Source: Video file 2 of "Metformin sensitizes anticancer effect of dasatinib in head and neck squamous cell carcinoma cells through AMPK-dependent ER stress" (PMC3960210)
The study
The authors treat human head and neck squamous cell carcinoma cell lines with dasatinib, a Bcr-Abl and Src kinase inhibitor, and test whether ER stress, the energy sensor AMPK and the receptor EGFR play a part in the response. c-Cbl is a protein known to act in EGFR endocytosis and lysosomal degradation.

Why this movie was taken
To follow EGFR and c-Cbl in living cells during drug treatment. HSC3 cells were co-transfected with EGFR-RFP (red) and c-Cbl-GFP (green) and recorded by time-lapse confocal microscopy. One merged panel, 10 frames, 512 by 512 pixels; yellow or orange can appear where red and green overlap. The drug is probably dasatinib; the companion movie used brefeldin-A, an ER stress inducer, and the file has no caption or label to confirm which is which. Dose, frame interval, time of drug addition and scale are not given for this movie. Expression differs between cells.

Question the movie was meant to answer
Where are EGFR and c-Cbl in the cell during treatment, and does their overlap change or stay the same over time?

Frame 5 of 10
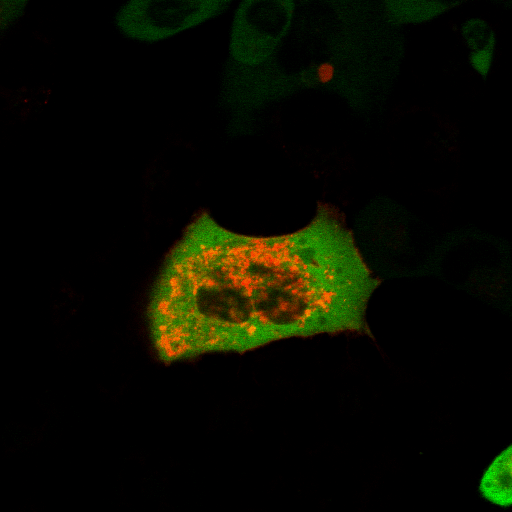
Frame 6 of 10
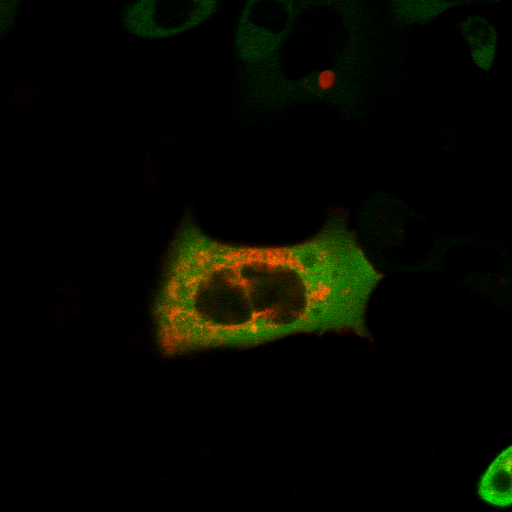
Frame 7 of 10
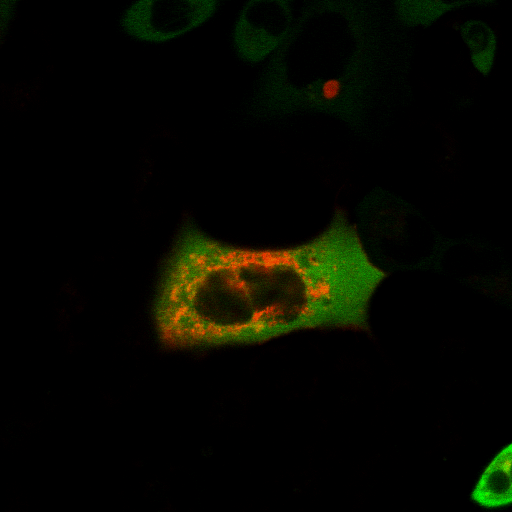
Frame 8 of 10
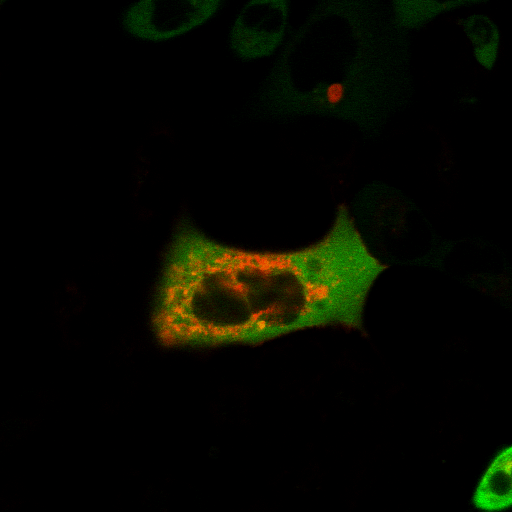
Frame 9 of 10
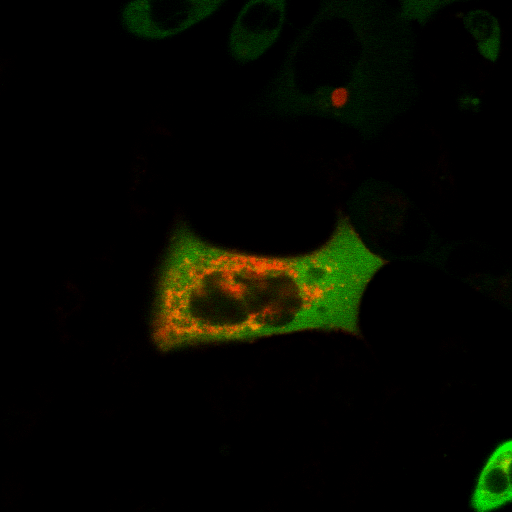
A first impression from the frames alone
One stationary perinuclear body holds EGFR and, from frame 6, a lasting excess of c-Cbl while neighbouring EGFR clusters do not. Seen: an EGFR-bright spot stands out in frame 5. In frames 6 to 10 it looks mixed-signal, and the earlier notes put its c-Cbl about a quarter to 40% above nearby cytosol. It stays beside the seam while the cell reshapes. Bright EGFR clusters above and right of the nuclei lack this excess, so simple bleed-through is unlikely. Known: c-Cbl can stay with ubiquitinated EGFR on endosomes. Inference: one long-lived degradative endosome, a juxtanuclear aggregate of overexpressed protein, or a centrosome-associated compartment held at the internuclear cleft could concentrate both. It bears directly on the movie's question, because overlap may rise at one site while the cell average does not.

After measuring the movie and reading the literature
One EGFR spot may carry extra c-Cbl
In one dasatinib-treated cancer cell, a small receptor-rich spot beside the nuclei looks richer in c-Cbl than the cytoplasm around it in the last five frames, but only one of those five frames passes every control, and cell thinning and a focus change explain much of the apparent rise.

What cannot be tested comes first: there is no organelle marker, z-stack, free cytosolic fluorophore, c-Cbl mutant or unlabelled cell. The evidence is one spot in one cell, and only one of five frames (frame 8) passes every control.

The cell is that of Fig. 2F, dasatinib, about 20 min per frame. EGFR sits in many perinuclear puncta; c-Cbl is mainly diffuse, with a median spot-to-ring ratio near 1. One punctum below the seam between two nuclear profiles differs. It is dim in frame 4, bright in frame 5 and followed to frame 10. Its green exceeds its local ring by 26, 35, 40, 40 and 54% in frames 6-10, and a fitted green peak lies within 2.2 pixels of the red peak.

The controls divide. The fitted peak exceeds every low-EGFR position in the same strip in frames 7-9, but every low-EGFR position in the cell only in frames 7 and 8. Red-green correlation beats shifted windows in frames 8-10, not 6-7. Cytosol matched for distance to edge and nucleus never reaches the spot in frames 6-8, but 8 and 12% of it does in frames 9 and 10. That site is also bright for its geometry in frames 4-5, before any coincident peak, and an injected peak is recovered correctly, so the failures are not from blindness of the fit. The cleft without a visible spot gives peaks up to 37 in frames 1-3, covering the frame 6 value.

The growth is not recruitment: spot green stays near 125-140 while the ring falls from 130 to 86 as the cell thins. The onset follows frame 5, a brighter, different optical section. Nor is it unique: a left-edge cluster matches it in frame 10. In the only other movie it is absent, 0 of 1. General bleed-through is unlikely.

I put a real, modest c-Cbl excess at one juxtanuclear EGFR compartment at about 45%, cytoplasmic geometry alone at 38%, an aggregate at 10%, autofluorescence or bleed-through at 7%. Endosome identity and binding are untested.

The paper reports whole-cell overlap only, rising early and then roughly flat, and does not mention the spot. Live EGFR and c-Cbl with perinuclear endosomes are published (PMC4716840), as are stress-induced perinuclear EGFR bodies (PMC4490399). What would remain new is a single-spot detail, at most another case of a known kind.

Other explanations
(1) Geometry only (about 38%): cytosol is thick in the wedge below the internuclear cleft and EGFR vesicles happen to lie there. For: the wedge without a visible spot gives peaks up to 36.9 in frames 1-3; the site is bright for its geometry already in frames 4-5 with no coincident peak; 8-12% of matched cytosol reaches the spot in frames 9-10; the ring falls while the spot is flat. Against: frame 8 passes all tests, and the peaks track the red centre in frames 8-10.
(2) Aggregate or aggresome of overexpressed protein, perhaps at the centrosome (about 10%). For: compact, juxtanuclear, persistent. Against: modest excess; no marker. Not excluded.
(3) Autofluorescence or red-to-green bleed-through (about 7%). For: orange in the merge, no unlabelled control. Against: other bright-red structures, including the red body in the upper cell (red 143, green 28 on 22), have little green. A single broad-spectrum body is not excluded.
Focus change explains the frame 5 to 6 onset under any of these.

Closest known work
Nearest: PMC4716840 (opened, passages): live COS-7 cells with EGFR-mCitrine, c-Cbl-mCherry and BFP-Rab11a; EGFR cycles through a pericentriolar Rab11 endosome, and ligand-bound EGFR is ubiquitinated by c-Cbl and goes through perinuclear endosomes to lysosomes. Same: both tagged proteins, live, perinuclear compartments. Different: EGF not dasatinib, with markers. Left as new, if real: a single spot with c-Cbl excess under dasatinib in one HSC3 cell, a detail rather than a new kind.
PMC4490399 (opened, passages): stress collects EGFR in perinuclear multivesicular bodies without its ubiquitination; no c-Cbl enrichment in the passages read.
PMC8209166 (opened, passages): perinuclear ligand-bound EGFR with LAMP1 and CD63; no c-Cbl imaging found.
PMC2790444 (opened, passages): mutant EGFR in perinuclear recycling endosomes with Src under monensin; no c-Cbl spot.
PMC4096430 (opened, passages): EGFR-Cbl-CIN85 on endosomes; CIN85 imaged.
PMC4503440 and PMC3476963 (opened, passages): c-Cbl, EGFR and endosomal sorting; no such body.
Others were seen only as search openings.

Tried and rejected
Recruitment over time: rejected, green in the spot is flat while the ring falls. Onset at frame 6: confounded by the frame 5 optical section. Exclusivity: holds for the median punctum, fails for (294,170) in frame 10. "Stationary": stays below the seam but wanders about 10 px; identity between frames is inferred. Bleed-through as general cause: rejected. Saturation at 255: none, but a red ceiling of 227. Difference filter ranking: inconclusive, low-red strip places score as high. Geometry-matched cytosol: passed in frames 6-8, failed in 9-10, and also exceeded in frames 4-5 where there is no coincident peak, so it cannot isolate the spot from its site. Shift test: failed in frames 6-7, passed in 8-10. My first report gave the strip null without the whole-cell null maxima, which the spot exceeds in only 2 of 5 frames; probabilities are lowered accordingly.

